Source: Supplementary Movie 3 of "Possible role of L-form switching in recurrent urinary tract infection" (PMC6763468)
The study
The authors look for cell-wall-deficient (L-form) bacteria in urine from older patients with recurrent urinary tract infection. They test how E. coli isolated from these patients behaves with and without phosphomycin, an antibiotic that blocks synthesis of cell-wall precursors, on different media, in urine and in zebrafish larvae.

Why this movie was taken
It follows patient isolate ST782, starting as L-forms, placed on osmoprotective L-form medium (brain heart infusion with 0.5 M sucrose and 8 mM MgSO4, in agarose) without phosphomycin. Companion movies show the walled isolate in phosphomycin, with and without osmoprotection. This is a single panel, apparently phase contrast, in which cells look dark on a grey background; there is no fluorescent marker. Time-lapse slides were kept at 30 °C. The matching figure covers 5 h; with 155 frames this would be about 2 min per frame, but the interval is not stated. No clock or scale bar is visible in the frames supplied.

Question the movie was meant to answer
What happens to the shape, growth and division of L-form cells once the antibiotic is no longer present, and when?

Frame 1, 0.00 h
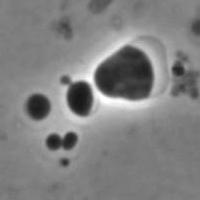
These are *E. coli* living without an intact cell wall. A walled cell is a rod because a peptidoglycan mesh between its inner and outer membranes bears turgor, with MreB-guided synthesis elongating the side wall and FtsZ-guided synthesis building the septum. Phosphomycin blocks MurA, the first committed step in making peptidoglycan precursors; without the mesh, cells usually burst, but sucrose lowers the osmotic difference and magnesium helps stabilise the membranes. In other work, L-forms multiply by membrane blebbing and tubulation driven by altered membrane synthesis [PMC4244569], although reports disagree on whether *E. coli* L-forms still need FtsZ [PMC7991099]. Here the drug is gone, so MurA should work again, and the test is whether these cells can rebuild a wall and rod shape. They may not start from nothing: phosphomycin-made *E. coli* L-forms in other work still stained for old peptidoglycan in the periplasm [PMC7991099].

At the start no cell is a rod. The cells are round, oval or lumpy and vary greatly in size, as expected when no wall sets width. Most are dense and dark, so they have kept their cytoplasm. The largest carries a pale, thinly bounded crescent on one flank, probably outer membrane lifted off the cytoplasm over a swollen periplasm; its oval neighbour has a smaller one. Two small spheres touch, but one frame cannot tell division from contact. The faint clumps nearby are probably lysed remains.

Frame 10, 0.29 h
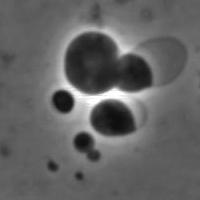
The largest cell is deforming as a soft membrane-bound body, with no sign yet of a wall setting its shape. It stretches, forms a shallow notch that almost smooths out by 0.19 h, then pinches within about six minutes into a large and a small lobe. The lobes still appear joined, so division is not complete. Its projected area has grown by about a third, so excess membrane relative to volume could drive the pinch, as in other L-forms. The relaxing notch and unequal lobes fit this better than a steadily closing septum, although FtsZ involvement cannot be excluded.

The pale compartment has swollen into a rounded dome beside the dense cytoplasm, and the oval cell's smaller one has widened too. This supports separation of outer from inner membrane, perhaps because outer membrane accumulates without wall tethering. The oval cell's outline also enlarges by more than half, while the lone sphere shrinks by about a fifth, late in the interval, so volume is not changing in step across the group. The touching spheres remain paired, with no sign of division.

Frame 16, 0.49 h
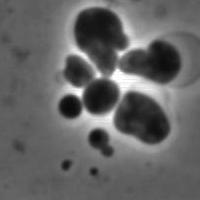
The large L-form is now multiplying by serial fission, without a rod shape or fixed division plane. The pinched small lobe rounds up and is visibly separate by 0.36 h, completing the division left open earlier. The large lobe then stretches, develops a waist and splits by about 0.42 h; its lower product splits again by 0.49 h into a sphere and an irregular body. One cell has given four unequal bodies in about 12 labelled minutes, too fast for a full growth cycle between splits. Stored surplus membrane probably lets existing cytoplasm be partitioned, although thin tethers could persist and chromosome inheritance is unknown.

The upper daughter also sends out a side bud and a tapering tail. The dome stays with the first small daughter, whose cytoplasm elongates and now bulges into it. The oval cell expands into its own compartment, now barely visible, supporting a swollen periplasm. The lone sphere is smallest, at about two-thirds of its starting area, near 0.36–0.39 h, then swells and rounds up again by 0.42 h; so quick and reversible a change fits water leaving and re-entering better than growth. The small pair remains unchanged.

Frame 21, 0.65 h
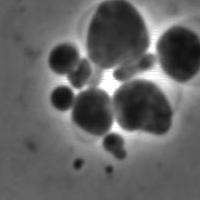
The L-forms are now redistributing cytoplasm between connected lobes, with one lobe swelling as its partner empties. The irregular daughter extrudes a small bud where it had a faint blister; within about ten minutes the bud becomes a dense sphere larger than its shrinking parent. This looks like flow through a narrow neck, but the pair's combined outline also grows by more than half, so water uptake, spreading or fast growth must add to it. The cell with the dome does the same: its main lobe rounds up and fills much of the pale compartment, while the other lobe thins into a beaded strand that appears separate by 0.65 h. Without a rigid wall, membrane tension and pressure differences probably drive this flow, and the displaced periplasm offers room to expand.

The upper daughter loses its side bud and enlarges as its tail fades to a pale strip reaching the lower sphere, so that earlier fission may have left a bridge. Its cytoplasm also looks paler, perhaps diluted by water uptake. New pale margins beside both cells suggest further outer-membrane separation. The small pair remains unchanged, and no cell shows rod shape.

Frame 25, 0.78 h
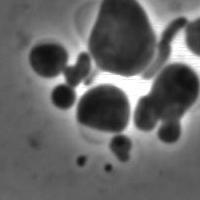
The oval L-form now remodels from one broad body into three unequal, still connected lobes. A notch deepens from 0.68 h, a side lobe rounds up by 0.75 h, and the main body lengthens away from it; by 0.78 h a second constriction appears. With no fixed division plane, this fits excess membrane being folded into lobes better than one organised septum, though FtsZ is not visible here.

The beaded strand draws out into a curved tube reaching the drifting cell beside it, while its far end pales. Cytoplasm is probably shifting along it, and it may still be tethered, so the earlier separation is uncertain. Its rod-like look is probably membrane tension, not a rebuilt wall.

The bud-derived sphere keeps enlarging, but its parent no longer clearly shrinks, so growth or water uptake may now contribute. Pale compartments widen beside the large upper cell and the enlarging lower cell, whose cytoplasm flattens against its own, supporting a swollen periplasm. The small dense sphere hardly changes, so growth remains uneven.

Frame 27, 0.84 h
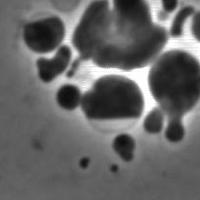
The L-forms are still changing by shape instability, and the largest now appears to be failing. The upper cell is a smooth pear at 0.81 h; by 0.84 h its outline has spread into irregular lobes around a deep cleft, and its centre has turned clearly paler within one frame. So sudden a change is not wall growth. Surplus membrane buckling as tension falls could fold the outline, but a paling centre with a ragged margin fits an envelope giving way at least as well. The rim stays dark, so most of the cytoplasm has not yet been lost. Its flank compartment is no longer in place, perhaps occupied by spreading cytoplasm or torn.

The three-lobed cell has largely pinched off its side lobe by 0.81 h, while its main body rounds up and the other lobe keeps a broad neck. The bud-derived sphere now looks separate from its parent, and its cytoplasm flattens beneath a new pale cap. The lower cell widens against its own compartment and bulges sideways. The curved tube loses its pale end and shortens, consistent with a membrane tether retracting. Wall-guided rods have not appeared.

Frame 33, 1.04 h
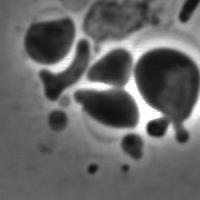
The population now shows both outcomes of living without a wall: one L-form lyses while others keep growing and dividing. The largest cell turns from dense to a pale, granular ghost by 0.88 h, so it has lost its cytoplasm; the abrupt spreading and pale centre at 0.84 h were probably the onset of this failure. The sphere beside its neighbour also pales suddenly and looks smaller but stays round, perhaps through partial leakage. The side lobe that had pinched off contracts into a dark, angular body by 0.97 h, probably losing water.

That neighbour, which carries the periplasm-like compartment, cuts inward from one side. The cleft deepens over about eight minutes, then leaves two lobes joined at most by a narrow neck at 1.04 h. Such one-sided ingression fits membrane folding better than a symmetrical FtsZ ring.

The large cell with the stalked lobe gains a pale outer margin and an internal pale zone, possibly a vacuole, as that lobe shrinks. The capped cell enlarges, and its former parent elongates into a curved, uneven body. A straight rod-like cell at the edge may be the former tube straightened, but does not establish wall recovery.

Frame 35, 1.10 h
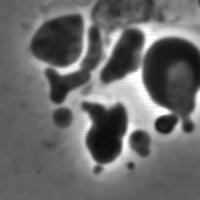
The L-form with the pale compartment completes its one-sided split: the narrow bridge is gone by 1.07 h and the daughters move apart. At the same step the lower daughter's cytoplasm surges into its compartment, which is no longer visible. The cytoplasm either filled the swollen periplasm or pushed out after the outer membrane tore; these frames cannot tell which. By 1.10 h this daughter is narrower, darker and lobed, with a waist and a deep notch. Lost confinement probably frees surplus membrane to fold. Darkening means thicker or more concentrated cytoplasm, but water loss through a damaged envelope would look the same, so it does not show that the cell is sound.

The upper daughter stretches from a wedge into a thick, tapered body, still too uneven to indicate wall-guided rod growth. The curved cell develops a kink with a shallow notch, possibly an early constriction. The capped cell also bulges toward its cap and becomes paler and mottled, perhaps through dilution. The largest intact cell's internal pale zone becomes more sharply rounded, strengthening the vacuole reading.

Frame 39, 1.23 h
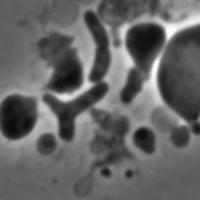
The L-forms now diverge: narrow cells divide and elongate with steadier width, while broad ones burst. The kinked curved cell separates by 1.14 h into a curved rod and a Y-shaped cell. The rod and the Y's arms then lengthen at fairly uniform width, the best sign so far that MurA is supplying precursors and a wall is again limiting diameter. Branching would fit elongation machinery restarting at several sites on a misshapen cell, though wall is not labelled; recovering *Vibrio* spheroplasts also grow branches of normal cell diameter, using the MreB-associated synthase PBP2 [PMC10602287]. The wedge-shaped daughter elongates, then by 1.20 h its cytoplasm parts into a pear and a short rod, perhaps still joined by pale envelope.

The dark lobed daughter becomes a granular ghost by 1.14 h, so its folding and darkening probably preceded envelope failure. The capped cell likewise scallops, and by 1.23 h half of it is ragged and pale. A dense round body appears nearby, either expelled or drifted in. The largest cell suddenly broadens and pales as its vacuole loses its outline, perhaps after rupturing internally.

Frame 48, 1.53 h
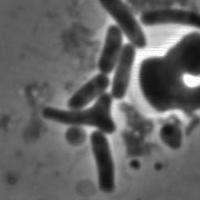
Rod-shaped growth and division have now returned in one lineage, so wall synthesis has very probably resumed. The curved rod splits by 1.30 h into two straighter cells, and the lower one lengthens and appears as two by 1.53 h. The Y-shaped cell sheds one lengthened arm as a rod by 1.43 h, which divides by 1.49 h, then has released a second by 1.53 h. Similar widths and cuts across the long axis fit MreB-guided elongation and FtsZ septation, though neither is labelled. The junction stays misshapen while its arms yield regular rods, so division dilutes the inherited defect.

Between 1.49 and 1.53 h every cell jumps to a new place at once, so recording was probably interrupted and identities across that step are inferred. Even before it, the lower rod lengthens by about half in 12 labelled minutes, a doubling in roughly 20. That is fast at 30 °C, so the labels may understate real time throughout.

Broad cells still fail: the capped cell and the round body at the edge become ghosts by 1.27 h, and the short rod beside the pear fragments. The pear swells into a block; after the jump the large bodies form a lobed mass around a gap, perhaps by folding or merging.

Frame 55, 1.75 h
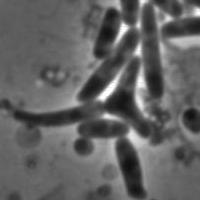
The population is now resolving into walled rods that multiply and wall-less giants that die. The lobed mass comes apart by 1.56 h; its nearer lobe rounds up, becomes notched, and between 1.62 and 1.69 h collapses into a broad granular ghost. It swelled without dividing, and its unsupported envelope probably ruptured as volume outran surplus membrane.

The rods divide regularly. The Y's second released rod develops a waist at 1.56 h and splits near its middle by 1.62 h; an upper rod also splits by then, and another by 1.69 h. Such central constrictions strengthen the case for FtsZ septation. The slim rod lengthens by over half at nearly constant width, as expected of MreB-guided side-wall growth. All rods lengthen abruptly around the lysis, so an unrecorded time gap may exaggerate the rate.

The Y's three arms extend while its junction stays misshapen. A pale band at the base of the longest may mark the next division site, but no cut is visible yet.

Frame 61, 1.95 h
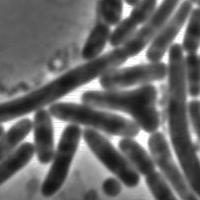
Wall-guided growth now dominates, and the misshapen Y keeps producing normal rods from its arms. The pale band at the base of its longest arm was indeed a division site: a cut forms there by 1.79 h and the arm is free by 1.82 h. A second elongated arm is cut off near the junction by 1.88 h, leaving a blunt three-cornered body. New wall apparently builds regular cylinders outward, while the junction keeps its inherited shape.

Between 1.82 and 1.85 h rods multiply and crowd the field, too much for two minutes of growth, so recording was probably interrupted; the labels understate elapsed time.

Afterwards rods lengthen at steady width, and an upper rod divides by 1.95 h as one beside the junction constricts. Two very long cells elongate well beyond their neighbours' length, suggesting septation still lags behind elongation in some lineages. The small dense sphere, probably the same one, neither grows nor becomes a rod; it may lack a chromosome or working wall machinery.

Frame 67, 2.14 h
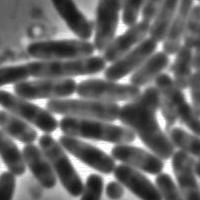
Walled growth is now nearly ordinary *E. coli* proliferation, with septation catching up with elongation. The very long cell is cut by 1.98 h, and its remaining part begins to constrict again by 2.14 h, so the septation lag was temporary. The rod beneath the Y splits near its middle by 2.01 h. Three more rods lengthen at steady width and divide between about 2.05 and 2.11 h, and their daughters push into alignment as they grow. Pale bands alternating with dense cytoplasm are probably segregated nucleoids, though DNA is unlabelled.

The Y lengthens its lower arm while its left arm becomes a slender rod, apparently cut at the base by 2.14 h. Its junction stays misshapen, so new wall still does not remodel the old part. The dense sphere remains inert.

Several rods would double in roughly 12–17 labelled minutes; the one above the Y goes from a single short rod to twice its length between 1.85 and 2.11 h. That is implausibly fast at 30 °C, so the labels probably understate time even between interruptions.

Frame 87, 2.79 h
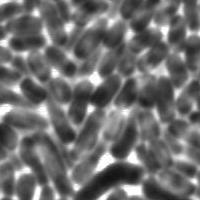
The colony now grows as ordinary walled *E. coli*, and division has largely undone its last branched cell. The Y's left arm is clearly free by about 2.2 h. Its lower arm grows into a long rod and is cut off between 2.40 and 2.44 h; its upper arm then extends, is marked off at its base by about 2.6 h and separates by 2.69 h, leaving a thick, bent rod. The junction has become a near-rod by losing its arms, though its excess width and curvature suggest the old wall is not fully reshaped. Septation, probably FtsZ-driven, can thus restore shape by division without rebuilding the junction.

Meanwhile the rods fill the open space and, from about 2.47 h, start to overlap near the Y. By 2.79 h much of the sheet is mottled with short, oval outlines. Growth pressure under the agarose probably tips and stacks cells, so these are more likely tilted rods than returning L-forms, although shorter cells from crowding cannot be excluded. The inert sphere can no longer be followed.

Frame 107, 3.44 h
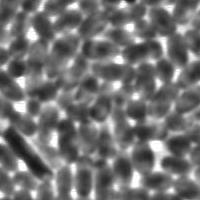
The walled *E. coli* have become a crowded, layered colony, and growth pressure now moves cells more than any remaining shape defect does. The thick, bent remnant of the Y is carried out at the field's edge, with only its end left at 3.02 h and nothing by 3.12 h, so its final reshaping cannot be followed.

Cells mostly look shorter and slimmer than at 2.79 h, packed in blurred, overlapping layers; the typical feature size falls by about a sixth. Tilting explains some round outlines, but several side-lying cells with parallel flanks are also short, so frequent division, perhaps as nutrients run low, probably contributes. One dark, straight rod, over twice its neighbours' length, appears abruptly at 3.34 h, where a pale, elongated body had lain just before. It more likely came into focus or rose from another layer than moved in from outside; its even width suggests a sound side wall with delayed septation.

Neighbours slide past one another less as the interval goes on, their relative motion falling by over a third, which suggests tightening packing or slowing growth. No L-form-like swelling or bursting can be identified, although stacking could hide isolated cases.

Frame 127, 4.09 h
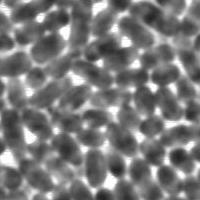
The walled *E. coli* keep a crowded, layered colony in motion, with no visible return to L-form growth. Neighbours keep changing places, with a clear rearrangement between 3.54 and 3.67 h, and growth, including in unseen layers, probably supplies the push. The motion is steady but about a third slower than it was at around 2.9 h, so packing or slower growth is still holding cells back.

The dark, long rod stays dark and in place until 3.64 h, then pales and blurs at the same spot between 3.64 and 3.77 h. Because it neither moves off nor leaves a granular ghost, it most likely slipped out of focus or under another layer rather than lysing; it is not recognisable by 3.86 h. Cells at 4.09 h are, on average, no larger and no more sharply outlined than at 3.44 h, although a few plump ones stand out, so there is no evidence of general widening. Rounded outlines persist beside parallel-sided rods, including a long one, but none clearly buds, fragments or bursts, so a mixture of upright and side-lying walled cells remains the better reading.

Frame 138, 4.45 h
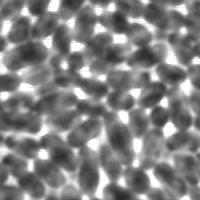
The walled *E. coli* still rearrange as a crowded, layered colony, about as fast as in the last interval, but single cells give only weak evidence on whether round outlines are tilted rods. One cell looks round until 4.16 h and becomes an oval by 4.22 h, mostly by narrowing rather than lengthening, so squeezing by neighbours, tilting or a focus change could each explain it. At 4.38 h a wider, dark cell lying almost crosswise takes its place within a single step at the field's edge; it may be the same cell tipped over, or another one pushed in. Nothing in the sequence suggests an L-form rebuilding its shape.

The broad cell beside it also turns, first steeper and then nearly flat between 4.32 and 4.45 h, while its outline lengthens. Its dark core and paler ends could mean two overlapping cells sliding apart, so neither its width nor its lengthening can be credited to wall growth alone. The cell below it pales, either because it is out of focus or because it has leaked; no granular ghost forms. Open gaps become more conspicuous, so packing is loosening locally, and no budding or fragmenting L-form is identifiable.

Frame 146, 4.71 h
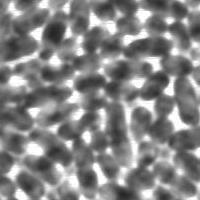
The walled *E. coli* still push one another through a layered colony, though their motion past neighbours slows by about a fifth. Some outlines change in ways that suggest tipping in both directions. Beside the broad cell that turned flat earlier, an elongated cell becomes a short, very dark oval by 4.68 h. That fits a rod rising on end, because light then crosses more cytoplasm, though overlap with another cell could also darken it. Conversely, a short, already somewhat elongated cell at the colony's far side becomes a long, parallel-sided rod by 4.68 h, so part of its apparent lengthening is probably tilt or focus.

Near it, a dark cell and its paler end resolve into a long, curved body with a faint pale band partway along. This may be a nearly completed septum or two abutting cells; no separation is visible. The central tapered cell becomes longer and straighter, but its lower end stays much paler, so it may be one rod close to division or two cells end to end. The earlier pale cell leaves no recognisable ghost, weakening the leakage explanation, and no L-form budding or bursting is identifiable.

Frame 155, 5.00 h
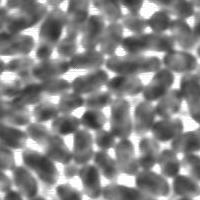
The walled *E. coli* still divide inside the crowded colony, but the colony itself is settling: cells now slide past neighbours only about half as fast as at 4.1–4.4 h, probably because packing tightens or growth slows. The clearest division is an elongated cell lying under a long neighbour at one side of the colony: it becomes well outlined by 4.87 h, narrows near its middle by 4.94 h, and is two short cells by 5.00 h. A second elongated cell just below it narrows and parts in the same way over the same frames. Central constrictions dividing cells into similar halves fit FtsZ septation. The long neighbour also breaks into a darker and a paler segment at the end, either by division or because overlapping cells slid apart.

The paler end of the central rod becomes a separate rounded cell by about 4.87 h, so this was a division or two cells end to end. Beside it, a dark oval and a smaller dark spot, joined by a paler stretch since about 4.65 h, merge into one long rod outline by about 4.87 h. They were probably the two ends of a single rod coming into even focus, not an oval that suddenly lengthened. The curved body straightens, but its faint band still does not prove separation. No L-form-like budding or bursting is visible.

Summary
*E. coli* L-forms lack the peptidoglycan mesh that sets width and bears turgor, so their membranes bud, fold and burst. With phosphomycin gone, MurA can supply wall precursors again. From 0.00 to about 1.1 h the cells were round or lobed and divided unequally by pinching, one body giving four between 0.29 and 0.49 h. Cytoplasm flowed between connected lobes, and pale, probably periplasmic, compartments swelled beside it. Broad cells failed from 0.88 h, the last large one by 1.69 h. Narrow cells fared better: a curved cell separated at 1.14 h into a curved rod and a Y-shaped cell, whose arms lengthened at steady width. By 1.53 h rods were dividing across their long axis, consistent with MreB-guided elongation and FtsZ septation. The Y released rods until only a thick, bent cell remained at 2.69 h. From about 2.8 h walled cells formed a crowded, layered colony whose motion slowed by over 60% by 5.00 h, while some cells still divided. Labelled times probably understate real time.

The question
Without the antibiotic, L-forms first keep growing and dividing irregularly, then some lineages return to walled, rod-shaped growth while the large L-forms followed here burst. The movie answers the shape and division part clearly: wall-less bodies at 0.00 and 0.84 h, steady-width arms by 1.23 h, rods dividing at 1.53 h, and no identifiable L-form proliferation in the later colony. It answers "when" only partly. Reversion appears between about 1.1 and 1.5 labelled hours, but the scene jumps at about 1.5, 1.7 and 1.8 h, and rods double in only 12–20 labelled minutes, too fast for 30 °C. In other work, phosphomycin-made *E. coli* L-forms had reverted to rods about 9 h after the drug was removed, under different conditions [PMC7991099]. Wall synthesis, MreB and FtsZ are inferred from shape. In the companion film of this isolate kept in phosphomycin, rods turn into irregular wall-less bodies and no rod re-forms, which supports a role for removal. That film starts from rods and is shorter, so it is not a matched control.

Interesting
First, narrow bodies recovered while broad ones burst (0.88–1.69 h). Small diameter may lower membrane tension or let the elongation machinery establish a cylinder. Confidence is low to moderate: few cells were followed, narrowness may result from recovery, and in the companion film of isolate ST144 a broad round body becomes lobed and stretches into narrower arms instead of bursting. In other work, reversion needed a shallow chamber that deforms the cells [PMC7991099]. L-forms of set sizes could be trapped in microchambers and imaged with a fluorescent D-amino acid to see whether size precedes wall synthesis.

Second, the Y produced regular rods from its arms while its junction stayed misshapen (1.23–2.69 h). Old wall may be reshaped little, so division dilutes the defect. I am fairly confident of the pattern, less of the cause. Branches of normal diameter also form on recovering *Vibrio* spheroplasts, through the MreB-associated synthase PBP2 [PMC10602287]. Pulse-chase wall labelling with MreB and FtsZ fusions would test the old-wall idea.

Third, pale compartments swelled, and cytoplasm later surged into one (1.07 h), whose cell lysed by 1.14 h. Outer-membrane separation may give room to expand yet precede failure. In *Vibrio* spheroplasts, by contrast, engulfing the excess periplasm is the usual first step of recovery [PMC10602287]. Confidence is low to moderate. Separate inner-membrane, outer-membrane and periplasmic markers would identify the space and what ruptures first.

